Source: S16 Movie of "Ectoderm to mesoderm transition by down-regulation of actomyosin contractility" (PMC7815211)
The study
The authors compare ectoderm and mesoderm of the early Xenopus gastrula, as single cells, cell doublets and tissue explants, and test how Rho/Rock signalling and two Rho regulators, Rnd1 and Shirin, affect cell and tissue behaviour.

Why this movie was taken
It is an example of micropipette aspiration, used to estimate tissue stiffness, viscosity and surface tension. The caption gives a control mesoderm explant; S15 Movie is the control ectoderm counterpart. Single brightfield panel, 5x objective, no fluorescent marker. The glass pipette (BSA-passivated, 100 or 125 µm diameter) enters from the top; the dark mass below is the explant. In these experiments a constant pressure of 220 or 250 Pa (depending on pipette size) was applied for 4 to 5 min, then set to 0; the exact values and moment for this movie are not stated. One frame per second; the printed clock, read as min:s, runs from 00:00 to 07:28 in the last usable frame. The scale bar is unlabelled, probably 100 µm as in the related figure.

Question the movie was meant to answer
How does the explant's shape change over time while pressure is applied and after it is set to 0?

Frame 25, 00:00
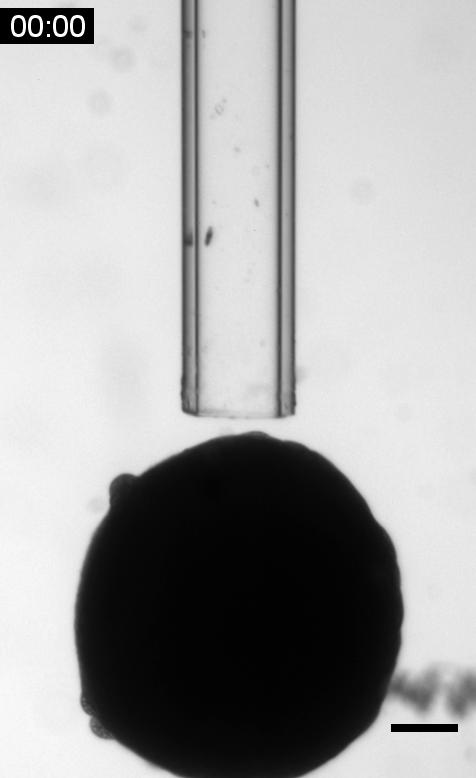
The explant is a ball of early gastrula mesoderm, hundreds or more embryonic cells held together by cadherin adhesion, each with a contractile actomyosin cortex regulated by Rho/Rock. It is probably opaque because its cells are packed with light-scattering yolk. In cell aggregates generally, adhesion and cortical tension together produce a tissue surface tension that rounds the mass up, while cells slipping and exchanging neighbours let it flow slowly like a viscous liquid.

Suction will pit these properties against a known force. In a viscoelastic tissue, a fast initial entry into the pipette mainly reports stiffness, the slower creep that follows reports viscosity, and retraction once pressure is zero reflects surface tension and stored elastic strain.

At present the tissue is unloaded by the pipette: a gap of fluid separates it from the mouth, and no tissue is inside. The explant is nearly spherical, roughly 480 µm across if the bar is 100 µm, so it has already rounded up and covers several times the width of the opening, about 120 µm. Its outline is slightly uneven, and a few cells or small clusters bulge from the flanks, probably loosely integrated or partly detached, so compaction is incomplete at the surface.

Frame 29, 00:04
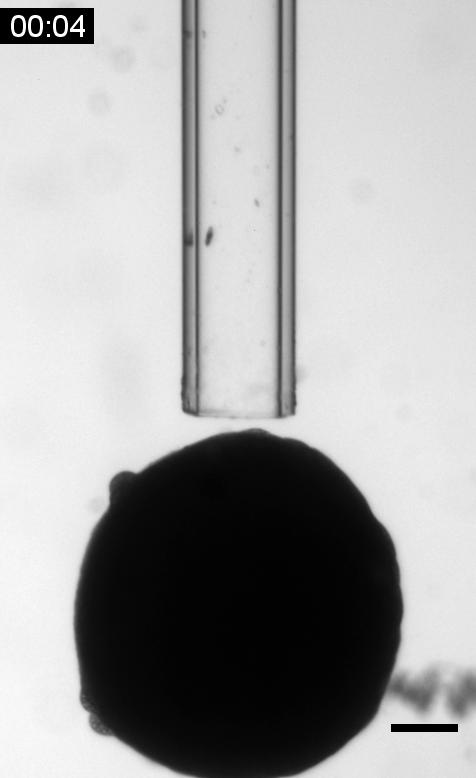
The explant keeps its shape for these four seconds and, in the last second, starts to drift toward the pipette as a whole. The crown and the cell cluster bulging from the flank move together by only a few micrometres, while the pipette stays put. Because the surface bumps keep their spacing and no tongue of tissue forms at the mouth, this is displacement of the whole ball rather than deformation, and it says nothing yet about stiffness or viscosity.

The likely cause is fluid beginning to flow into the pipette and dragging the free explant along, though a manual adjustment of the dish cannot be excluded. A gap still remains, so the tissue has not sealed the opening and the pressure difference cannot yet act across its surface. The loosely attached cells at the flanks move with the mass, so they still adhere to it.

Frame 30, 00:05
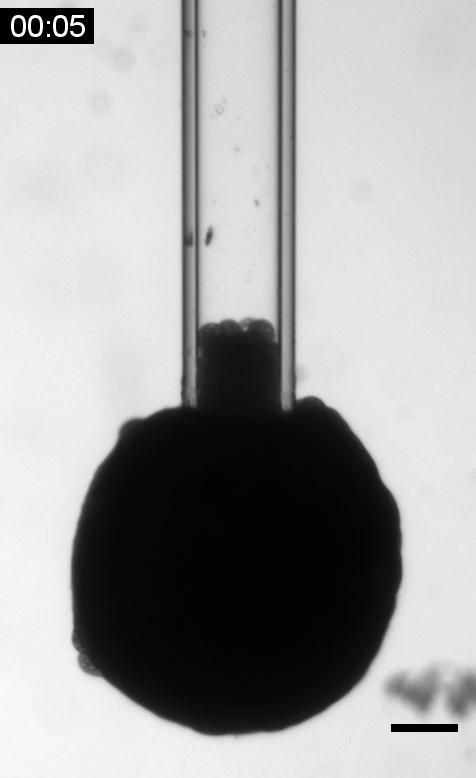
The mesoderm has sealed the pipette and yielded to suction: within one second a tongue of tissue about 140 µm long, slightly more than the pipette's inner diameter, fills the bore. The drift at 00:04 was therefore probably the start of suction. The body moved roughly 80 µm toward the pipette, while the crown went about twice as far, so this is true deformation as well as displacement. Extensive neighbour exchange or active cell movement is unlikely this quickly. The entry is more likely passive, mostly elastic stretching of cells and junctions, although a pressure transient at sealing could have exaggerated it.

The tongue is already longer than the pipette radius, which suggests that suction exceeds the resistance from surface tension. Its cells still hold together, but those at the front bulge individually instead of forming a smooth cap, perhaps because tension along that surface is low. Outside the rim, the ball remains nearly round, with a small shoulder of tissue beside the glass.

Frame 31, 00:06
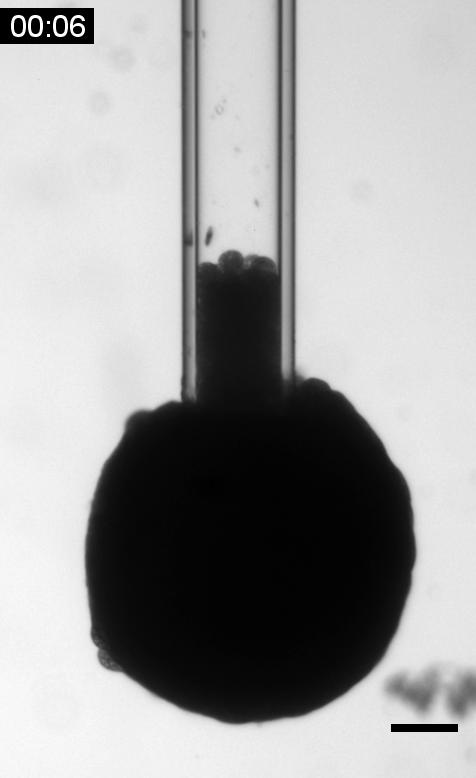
The mesoderm is still in its fast entry phase, so the tongue at 00:05 was only part of the initial response. It lengthens by about 100 µm in this second, to roughly 230 µm, nearly twice the bore width. The far side of the ball advances only about 20 µm, so most of this is now deformation rather than transport of the whole explant. The ball barely shrinks, as expected when the added tongue holds only about 2% of its volume.

The leading cells seem to keep their order, with the middle one bulging further ahead, perhaps because it is away from wall drag. That fits passive stretching of an adherent tissue, though some cell slippage inside the opaque tongue is possible and a pressure transient remains plausible. The ball also swivels slightly around the mouth, carrying its flank cells along, so the taller shoulder beside the glass partly reflects rotation rather than tissue flow.

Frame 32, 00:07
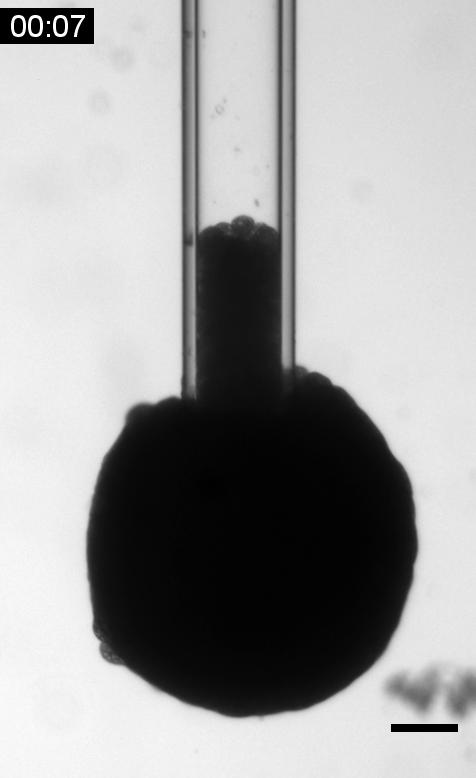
The mesoderm is still being drawn in, but its fast entry is slowing. The tongue gains about 50 µm this second, roughly half the previous gain, and reaches about 295 µm, nearly two and a half bore widths. Slowing under suction is what a viscoelastic tissue would do as stretched cells and junctions take up load while internal friction delays the full elastic response. A fading pressure transient or drag along the glass could contribute. The tongue is still advancing far too fast to call this the slow viscous creep.

The far side of the ball moves up only about 10 µm, so most of the advance is again deformation. The leading cells remain attached, but their front is now more even and gently domed, with the edges trailing at the wall. The most prominent cell lies further across the bore, so cells have shifted slightly or the tongue has twisted, which weakens my reading of a fixed cell order. The shoulder beside the glass creeps up slightly, probably with the ball's continuing swivel.

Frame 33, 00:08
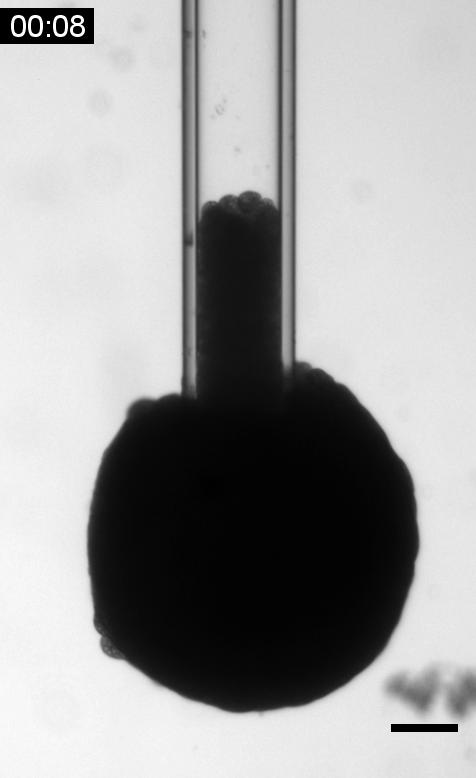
The mesoderm is still yielding quickly to suction, but resistance keeps building. The tongue gains about 35 to 40 µm this second, against roughly 50 before, and reaches about 335 µm, around 2.7 bore widths. The decline is gentler than in the previous second, so stretch of cells and junctions may be giving way to slower, friction-limited deformation, probably including some cell slippage. It is too early to separate the two or to call this steady viscous creep, and wall drag should also grow as more tissue contacts the glass.

The leading cells now stand out as rounded bulges with clefts between them, yet none detaches. Their adhesion therefore holds, while each free surface probably keeps enough cortical tension to round up. The most prominent cell shifts slightly further across the bore, and its neighbour nearly catches up, supporting small local shifts or twisting.

The ball, flank cells and shoulder rise together by only 5 to 8 µm, so the shoulder's rise is now mostly whole-body transport, with little further swivel.

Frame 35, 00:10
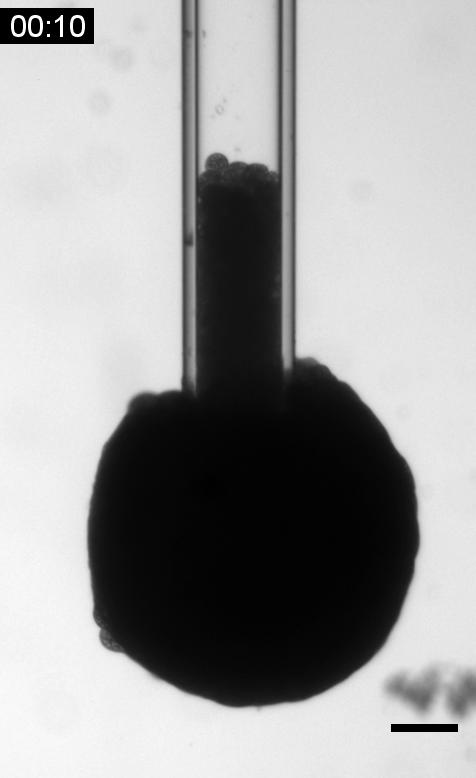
The mesoderm keeps yielding, but more slowly. Averaged across its front, the tongue gains roughly 34 µm in the first second and 20 µm in the next, and its tip reaches about 390 µm, just over three bore widths. This continued deceleration fits a viscoelastic response in which friction between cells, and increasingly against the glass, limits further stretch. The speed is still falling, so a steady viscous rate cannot yet be read.

The front now shows clearer local rearrangement. A cell toward one side of the bore pushes past the previously leading one, then stands out as a nearly round, translucent, granular ball. It has probably lost much of its contact area, so its cortex rounds it up, yet it advances with the tongue and so probably remains attached. A cell emerging from behind cannot be excluded, but either way cells are slipping locally.

The far side of the ball rises only about 8 µm over both seconds, with its width unchanged, so tissue supply to the tongue still barely depletes it.

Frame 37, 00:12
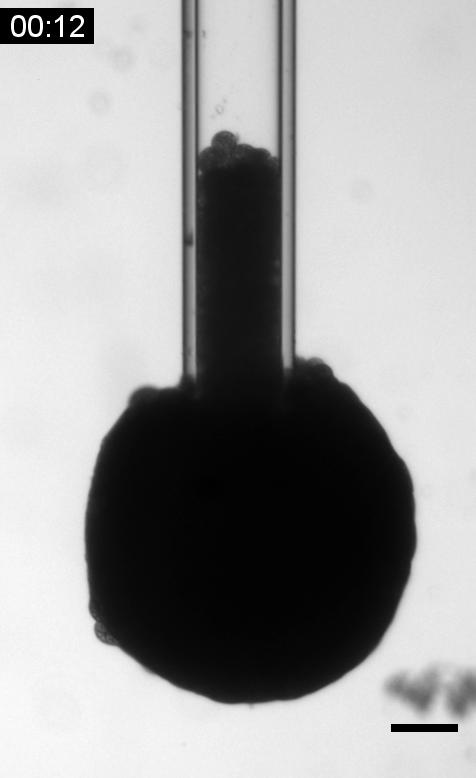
The mesoderm continues to enter at a falling speed: most of its front gains about 15 µm in the first second and 13 µm in the next, bringing the tip of the tongue to roughly 425 µm. Pale gaps at the wall, probably small fluid pockets between cells, advance at about the same pace as the front. The column is therefore mostly sliding as a plug, with most deformation probably occurring where tissue funnels through the mouth. BSA-passivated glass should favour such slip, which weakens wall drag as the main brake and favours resistance within the tissue, although friction is not excluded.

The rounded cell gains a few micrometres more per second than its neighbours and shifts toward the middle of the bore, evidence of further local slippage at the front. It still touches the cells below, so it probably remains attached by a small contact.

Outside, the ball rises about 5 µm and swivels slightly again, carrying its flank cells and spreading the shoulder cells beside the glass, with no clear shrinkage.

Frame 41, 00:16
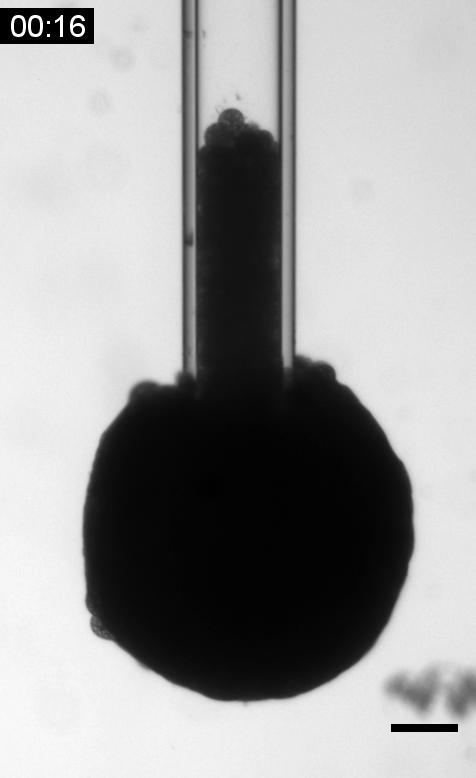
The mesoderm is still entering the pipette, but the rapid phase is dying away. The tongue gains about 30 to 35 µm over four seconds, its tip reaching roughly 460 µm. The tip slows from about 13 to 6 µm per second, losing roughly a quarter of its speed each second. Such decay suggests a viscoelastic transient lasting a few seconds, probably stretched cells and junctions taking up load against internal friction. A slower, flow-dominated creep may follow, but no constant rate has emerged. An active cortical stiffening response could contribute, but is not needed to explain the slowing.

The rounded leading cell no longer outpaces its neighbours overall, so its contact is probably holding. The paler cell beneath it rounds up and draws away from the glass, while cells at the wall trail, making the front more domed; local adhesion and wall friction may both matter.

Outside, the ball rises about 3 µm and swivels slightly, carrying its flank and shoulder cells, without detectable shrinkage.

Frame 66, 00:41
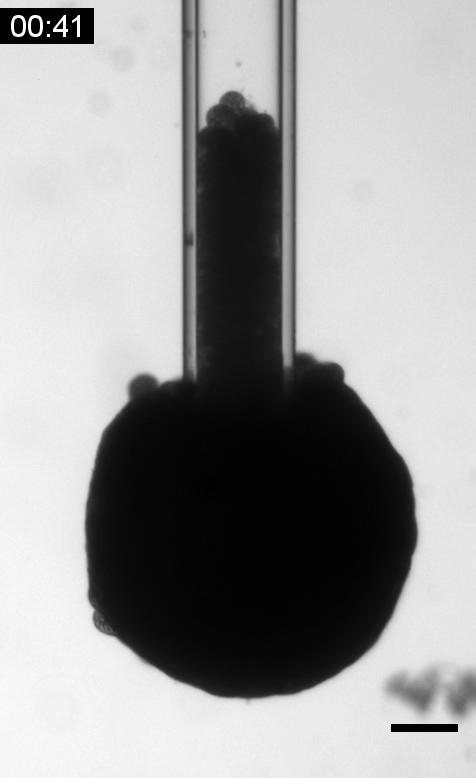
The mesoderm has passed from its fast viscoelastic entry into slow creep. The tongue gains about 26 µm over these 25 s, its tip reaching roughly 485 µm. The tip advances at nearly 3 µm per second at first, about 1 by 00:24, and roughly 0.5 from about 00:30 to 00:41. If the earlier decay had continued, movement would have almost stopped by now, so a second, slower process is probably taking over. Cells slipping and exchanging neighbours at the mouth is the likeliest one, and its rate would report tissue viscosity; in spheroids of other cells, too, a fast elastic step gives way to steady viscous flow [PMC10045894]. A longer-lived elastic relaxation is not yet excluded.

The leading cells keep their order and none detaches, so the visible front is carried along rather than remixing. Pockets along the wall still ride with it, supporting plug-like sliding.

Outside, the ball rises and shifts sideways by about 5 µm each, without clear shrinkage. On one shoulder, a cell rounds up and stands out from the surface, probably losing contact area with its neighbours.

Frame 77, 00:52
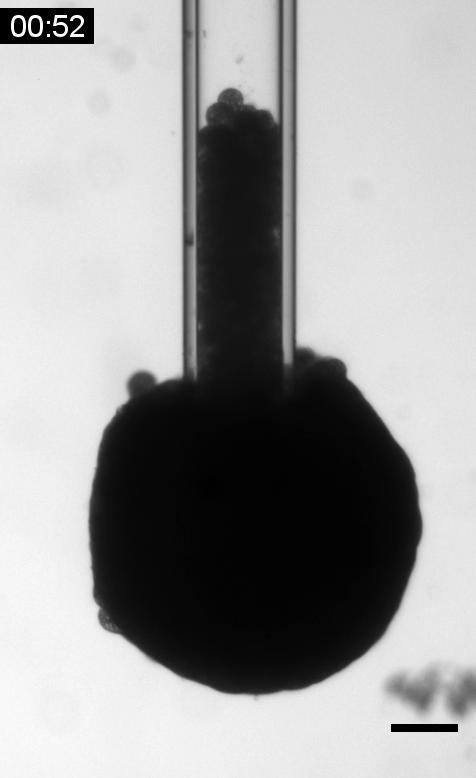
The mesoderm is now creeping at close to a steady pace: the tongue's tip advances about 5 µm in 11 s, near the 0.5 µm per second reached by 00:41, so the earlier sharp deceleration has largely ended. A sustained slow rate would fit viscous flow with cells slipping past one another, but so short a step cannot exclude the tail of an elastic relaxation.

This gain may not all be tissue funnelling through the mouth. The far side of the ball and its shoulders rise by about the same few micrometres, so the explant has hardly lengthened from tip to base. Part of the advance is therefore probably the ball settling more deeply around the rim, which would make the tongue's speed an imperfect measure of viscosity.

The ball also swings about 5 to 10 µm sideways beneath the mouth, without visible shrinkage. The leading cells keep their order, and the rounded shoulder and flank cells stay attached, so their adhesion holds under continued load.

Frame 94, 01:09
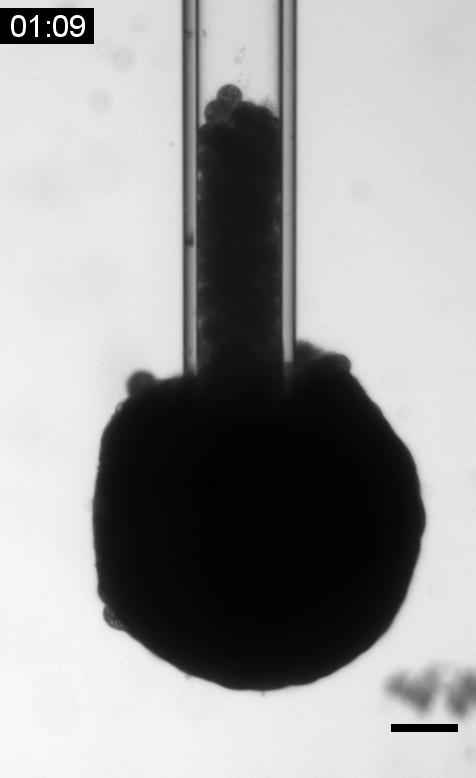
The mesoderm is still in slow creep, with no second slowdown as sharp as the first. Its tongue gains about 6 µm over 17 s, roughly 0.4 µm per second, and its tip reaches about 490 µm. The near-steady rate favours flow by cell slippage, but a long elastic tail remains possible. The far side of the ball again rises by almost the same amount, so the explant seating more deeply around the rim probably still contributes, and the tip's speed may overstate the flow into the bore.

The ball swings again about the mouth: its base moves sideways about 10 µm, the flank about half that, and one shoulder rises more than the other, all without visible shrinkage. Pale pockets along the tongue's sides become more distinct, perhaps because cells there are rounding up and loosening from neighbours or glass, although the swing could also expose them. The leading, shoulder and flank cells stay attached in the same order.

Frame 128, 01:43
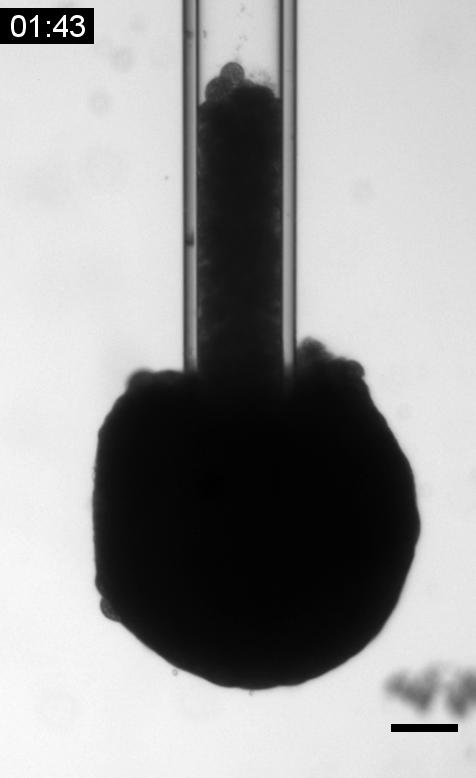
The mesoderm is creeping faster: its tip climbs from about 0.4 to nearly 1 µm per second by 01:25 and then holds close to that pace, so the tongue gains about 30 µm in 34 s and reaches roughly 525 µm. A simple elastic tail should keep slowing, so sustained advance strengthens the case for viscous flow by cell slippage. The speed-up is unexplained: cell contacts near the mouth may be yielding, or friction at the rim or glass easing, but a pressure change cannot be excluded. The slow rates up to 01:09 were therefore not yet a final plateau.

The base of the ball rises only about 2 µm, so this gain mostly reflects tissue entering the bore rather than the explant seating more deeply. The ball also swivels: one flank cell rises about 10 µm while cells on the opposite shoulder shift outward and down. Its narrowing by about 8 µm exceeds what the added tongue volume predicts, so swivelling or reshaping probably contributes.

The two rounded leading cells ride forward attached, but fine granules gather ahead of the front beside them. Damaged cells may be shedding their contents, or fluid leaking along the glass may carry debris forward.

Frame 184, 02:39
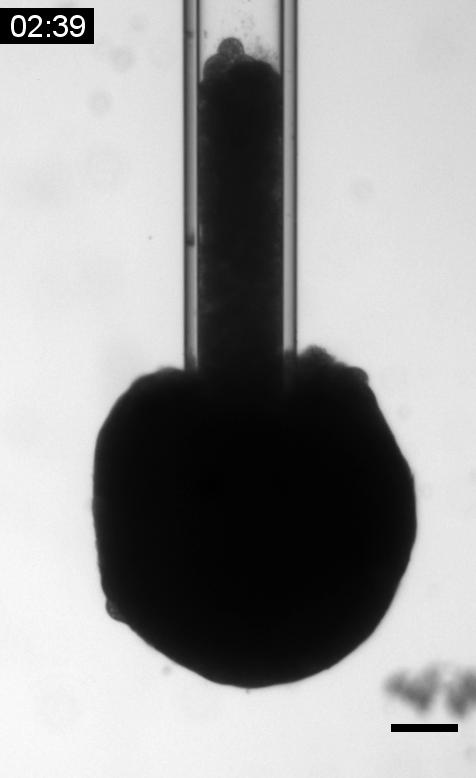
The mesoderm keeps flowing into the pipette, but the quicker creep seen by 01:43 is easing again. The tongue gains about 37 µm in 56 s and reaches roughly 560 µm, slowing from about 0.9 to 0.5 µm per second. Such prolonged advance still favours viscous flow by cell slippage, although the uneven rate means one tip speed is only a rough guide to viscosity. Growing wall contact, or tissue resisting passage through the mouth, could be slowing it.

The base rises only about 2 µm, so nearly all the gain is tissue entering the bore. Outside, the ball narrows slightly and its surface smooths: the bulge on one shoulder merges into the outline and the flank cell protrudes less. Tissue surface tension may be drawing these cells in, though rotation could hide them. On the opposite shoulder, cells move outward and down from the rim by about 10 µm, suggesting swivel or local slippage, while the cells heaped against the glass form a peak whose outline roughens.

The two leading cells remain attached, but the granular haze beside them thickens. This makes damage to a few exposed cells likelier, although drifting debris is not excluded.

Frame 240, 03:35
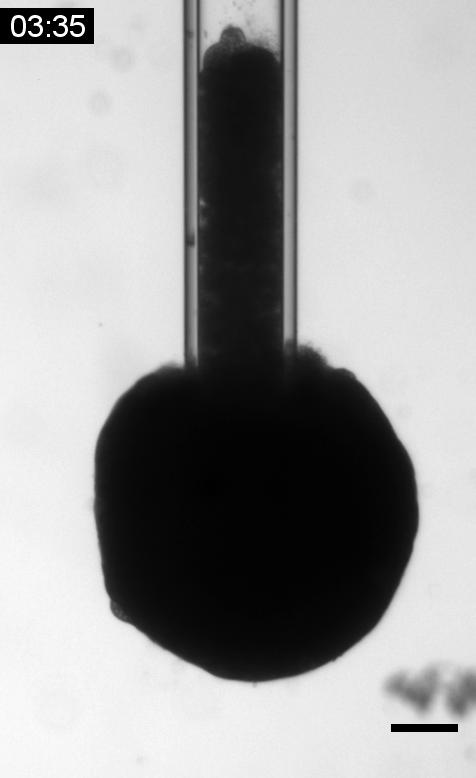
The mesoderm is still being drawn in, but its creep has slowed further, so suction is probably still on. The tongue gains about 18 µm in 56 s, roughly 0.3 µm per second against 0.5 late in the last interval, and reaches about 580 µm. The base rises about 9 µm, so about half of this advance may be the explant seating more deeply around the rim; tissue flow into the bore has therefore slowed even more than the tip suggests. Growing wall drag or resistance at the mouth could cause this, and a slow elastic tail again becomes plausible.

The shoulder cells that had moved outward now shift about 15 µm toward the pipette. The base swings too little for simple swivel to explain this, so surface cells may be converging on the mouth, although twisting is possible. Pale gaps along the tongue become clearer, probably where cells lose contact with neighbours or glass.

The leading cells stay attached, with a shallower cleft between them, perhaps as they regain contact. Granules keep collecting ahead of the rest of the front, so a few cells are probably breaking down or debris is still being drawn along.

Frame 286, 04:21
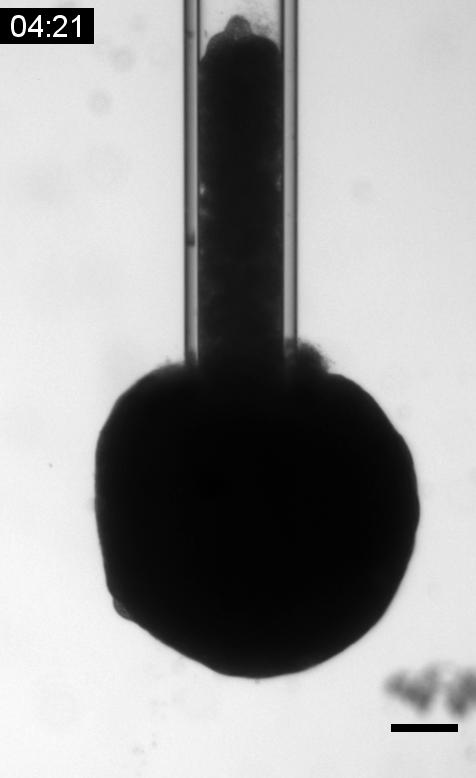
The mesoderm is still creeping into the pipette under suction, and its slowing has levelled off: the tongue gains about 16 to 18 µm in 46 s, a little under 0.4 µm per second, about as fast as before, and its tip reaches roughly 597 µm. The base of the ball rises about 6 µm, so about two thirds of the gain is tissue entering the bore. An advance that persists rather than dying away again favours viscous flow by cell slippage over a slow elastic tail.

Pale gaps near the front ride forward about as far as it does, but deeper gaps along one wall gain only about half as much. The column therefore slides largely as a plug, with some stretch or shear along that wall. The lobe of cells on one shoulder flattens into the outline: its edge recedes toward the rim while the surface there sinks about 10 µm. Cells may be converging on the mouth or being drawn in by surface tension, and twisting remains possible.

Between that shoulder and the glass, the heaped cells lose their smooth outline and shed granules, so some have probably broken down, releasing yolk. The leading cells and flank cell stay attached.

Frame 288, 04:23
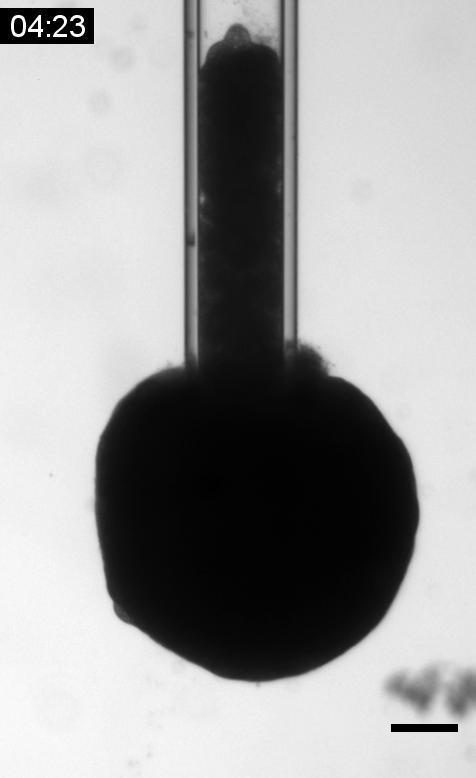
The mesoderm has reversed direction and is now backing out of the pipette, so suction has probably just been set to zero. Its tongue retreats about 14 µm in two seconds, roughly 7 µm per second against an advance of about 0.4 before. The ball shifts about 5 µm away from the pipette, so around two thirds of the retreat is shortening of the whole explant, while the rest is probably release of its seating on the rim.

Such a prompt reversal probably reflects elastic strain still stored in stretched cells and junctions, with tissue surface tension also pulling the mass back toward a ball; residual outflow of fluid could contribute. Pale gaps along the wall retreat about as far as the front, so the column is sliding back largely as a plug. Most of the tongue is still in place, and how much recovers will help separate elastic stretch from lasting flow. The leading cells stay attached.

